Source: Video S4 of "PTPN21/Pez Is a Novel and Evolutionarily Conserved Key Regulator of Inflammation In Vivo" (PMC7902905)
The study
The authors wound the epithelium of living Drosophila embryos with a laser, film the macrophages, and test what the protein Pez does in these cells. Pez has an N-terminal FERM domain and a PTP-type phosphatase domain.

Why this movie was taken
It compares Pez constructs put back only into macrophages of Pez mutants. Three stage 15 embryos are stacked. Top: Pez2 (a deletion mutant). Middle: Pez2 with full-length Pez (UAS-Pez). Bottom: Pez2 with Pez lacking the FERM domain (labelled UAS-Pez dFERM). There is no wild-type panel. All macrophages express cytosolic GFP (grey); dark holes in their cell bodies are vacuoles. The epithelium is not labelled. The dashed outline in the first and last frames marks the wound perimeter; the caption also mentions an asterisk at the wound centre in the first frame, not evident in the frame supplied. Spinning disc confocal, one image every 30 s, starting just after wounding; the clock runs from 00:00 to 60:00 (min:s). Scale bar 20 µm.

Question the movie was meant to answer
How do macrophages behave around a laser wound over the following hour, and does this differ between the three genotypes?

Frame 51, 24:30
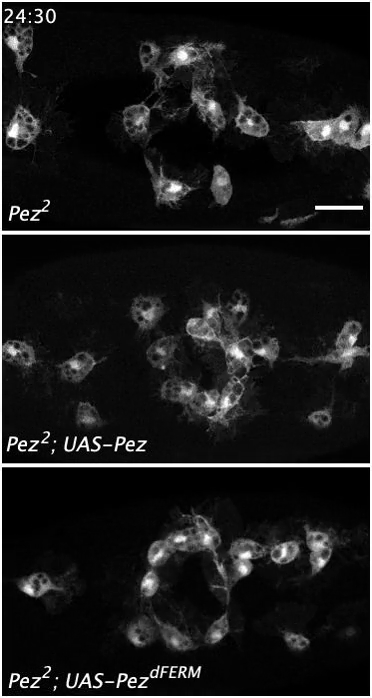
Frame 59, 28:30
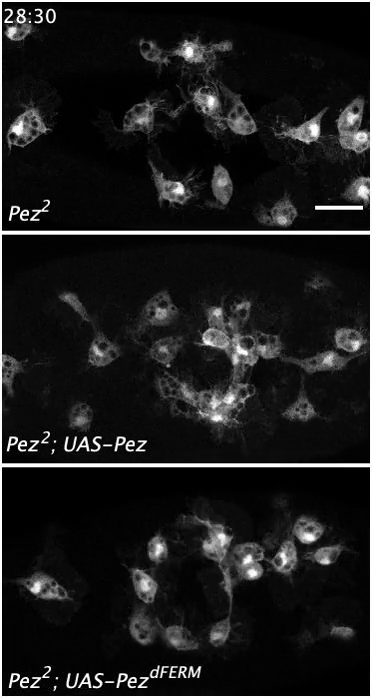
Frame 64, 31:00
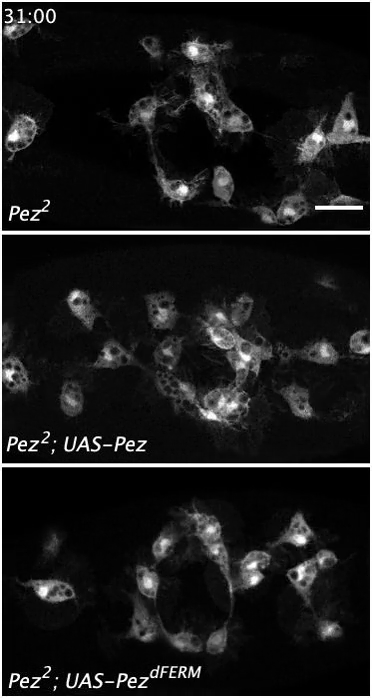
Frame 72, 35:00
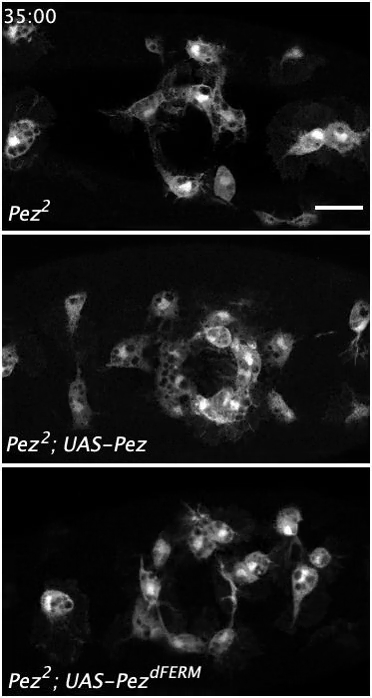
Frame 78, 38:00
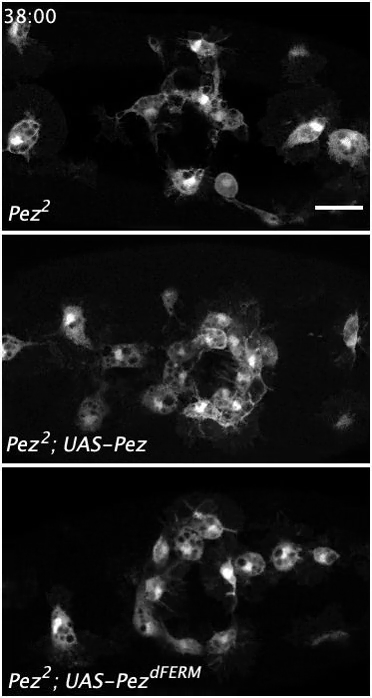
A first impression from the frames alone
Outer Pez2 cells stay bunched and share a broad lamella instead of dispersing, then advance only after re-ordering into single file. Seen: cells bunch from about 23:30, stay in contact through repeated shape changes with little inward gain, spread a broad faint sheet at 43:00-53:00, and move inward by 57:00 as the clump becomes a line. Established: touching embryonic macrophages normally repel and separate. Inference: without Pez, contacts may be over-adhesive or fail to resolve, so a jam limits supply to the wound; alternatively protrusion is not coupled to traction. It could give a cell-contact explanation for poor accumulation instead of a sensing defect.

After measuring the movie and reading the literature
Bunched mutant macrophages: no sign of sticking
In one fly embryo lacking Pez, a group of immune cells lingers in contact beside a wound, but they separate twice, a control pair stays in contact for about 10 minutes too, and mutant embryos are reported to hold more of these cells, so a fault in letting go is not shown.

Two limits come first. The deciding test, contact times at matched cell density, cannot be made from these movies, and tissue drift could not be measured: my registration failed to recover an injected shift. Everything about the Pez2 cluster rests on one cluster in one embryo.

Right of the wound, several Pez2 macrophages do lie body to body for much of 23:30-58:00, ringed by thin sheets. From frame 49 to 113 the lead cell travelled 41 um for a net 3.8 um.

The details that would suggest faulty contacts mostly fail. The lead detached from its follower in two clear episodes, frames 56-61 and 77-83; the longest unbroken merge was about 17 minutes. The one advance did not wait for single file. Nuclei were in line at frames 84-92 with little gain, the group then retreated 11 um, and inward movement began around frame 106 while cells were clumped, though it continued after the line returned at 116. The sheet is scalloped, and its area per body area is roughly that of a lone cell.

A lone Pez2 cell left of the wound gives a mixed answer. Over frames 49-97 it gained as little as the cluster lead: net 6.4 against 5.9 um, net/path 0.30 for both. So a stall of that size does not require body contact. Over 49-113, however, it did better, 11.7 um and 0.42 against 3.8 um and 0.09. Contact may add to the delay, as ordinary repulsion could.

Control cells also linger together. In Video S3, the one outer pair I timed was merged in every frame from 28 to 49, about 10 minutes, drifting away from the wound before parting. That is shorter than 17 minutes, and unwounded PezCB cells touch more than control (69% against 47%, one embryo each, about 17 against 7 objects). But both Pez mutants have more ventral macrophages, about 26-27 against 17 (Fig S2D), and the authors report normal speed, dispersal and unwounded meandering with poorer steering after wounding. Crowding plus poor steering is the simplest account; that it suffices is inferred.

Myosin II and diaphanous mutant hemocytes are known to stay in contact longer (PMC4398973). Nothing here places Pez with them, and a modest effect is not excluded. I found no contact analysis in the source passages and figures opened.

Verdict: bunching partly confirmed; contact jam not supported; low interest.

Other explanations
1. Pez loss prolongs contacts or weakens repulsion and a jam limits supply (about 12%). For: 17 min merge; more touching in PezCB; lead lagged the lone cell after frame 97. Against: 2 separations; group retreated from a line and advanced from a clump; dispersal, speed and unwounded meandering reported normal (S1H-I, S2A-C).
2. Ordinary contact repulsion pushes the lead around: the 11 um retreat while other cells are close (about 10%, untested). It would make contact matter without any Pez-specific defect.
3. Protrusion not coupled to traction (about 3%). Against: the lead later moves inward about 1.7 um/min and retreats at 2.8 um/min, within the published range (Fig 1D).
4. Tissue or embryo motion explains part of the retreat and advance (about 10%). Drift could not be measured. Against uniform drift: the lone cell moves 2.4 um in x while the lead moves 11.1 um (frames 97-105), then the two move in opposite directions, +8.3 and -15.7 um (105-121). Local tissue motion is not excluded.

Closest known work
PMC7902905 (source, opened in passages): same movie and genotypes; wound-steering defect and raised cell number; no contact analysis found.
PMC4398973 (nearest for mechanism, opened in passages): Drosophila hemocyte contact inhibition. Lamellae touch about 105 s before microtubule alignment and retract about 32 s after; zip (myosin II) and dia mutants stay in contact longer. Same cell type and same proposed idea; differs in genes, no wound, pair collisions scored by lamella contact. Left as new: only that Pez2 outer cells were seen merged for up to 17 min in one crowded wounded embryo.
PMC8321020 (opened in passages): control and Shot3 macrophage clumps, one lasting 180 s; differences significant only in specific conditions.
PMC10901363, PMC6584639 (abstracts in search only): PTPN21 biochemistry and integrin trafficking; plausibility only.

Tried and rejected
My earlier statement that the lone cell stalled 'just as much' is withdrawn beyond frame 97. Its first track jumped cells; the second segmented badly (net 4 um, ratio 0.15 at 49-97); the hole-filled track, checked by overlay, gives 6.4 um and 0.30. Automatic tracks of other outer cells (4 control, 5 PezCB, 7 rescue) overlap widely (net/path 0.14-0.66, 0.21-0.67, 0.11-0.72) but were not checked by eye and some merged or touched the edge, so they carry no weight; no dFERM track was returned. Drift registration failed its control. Touching fraction in S2: density mismatch, over-splitting. Automatic test on the control wound-edge pair flickered with threshold.

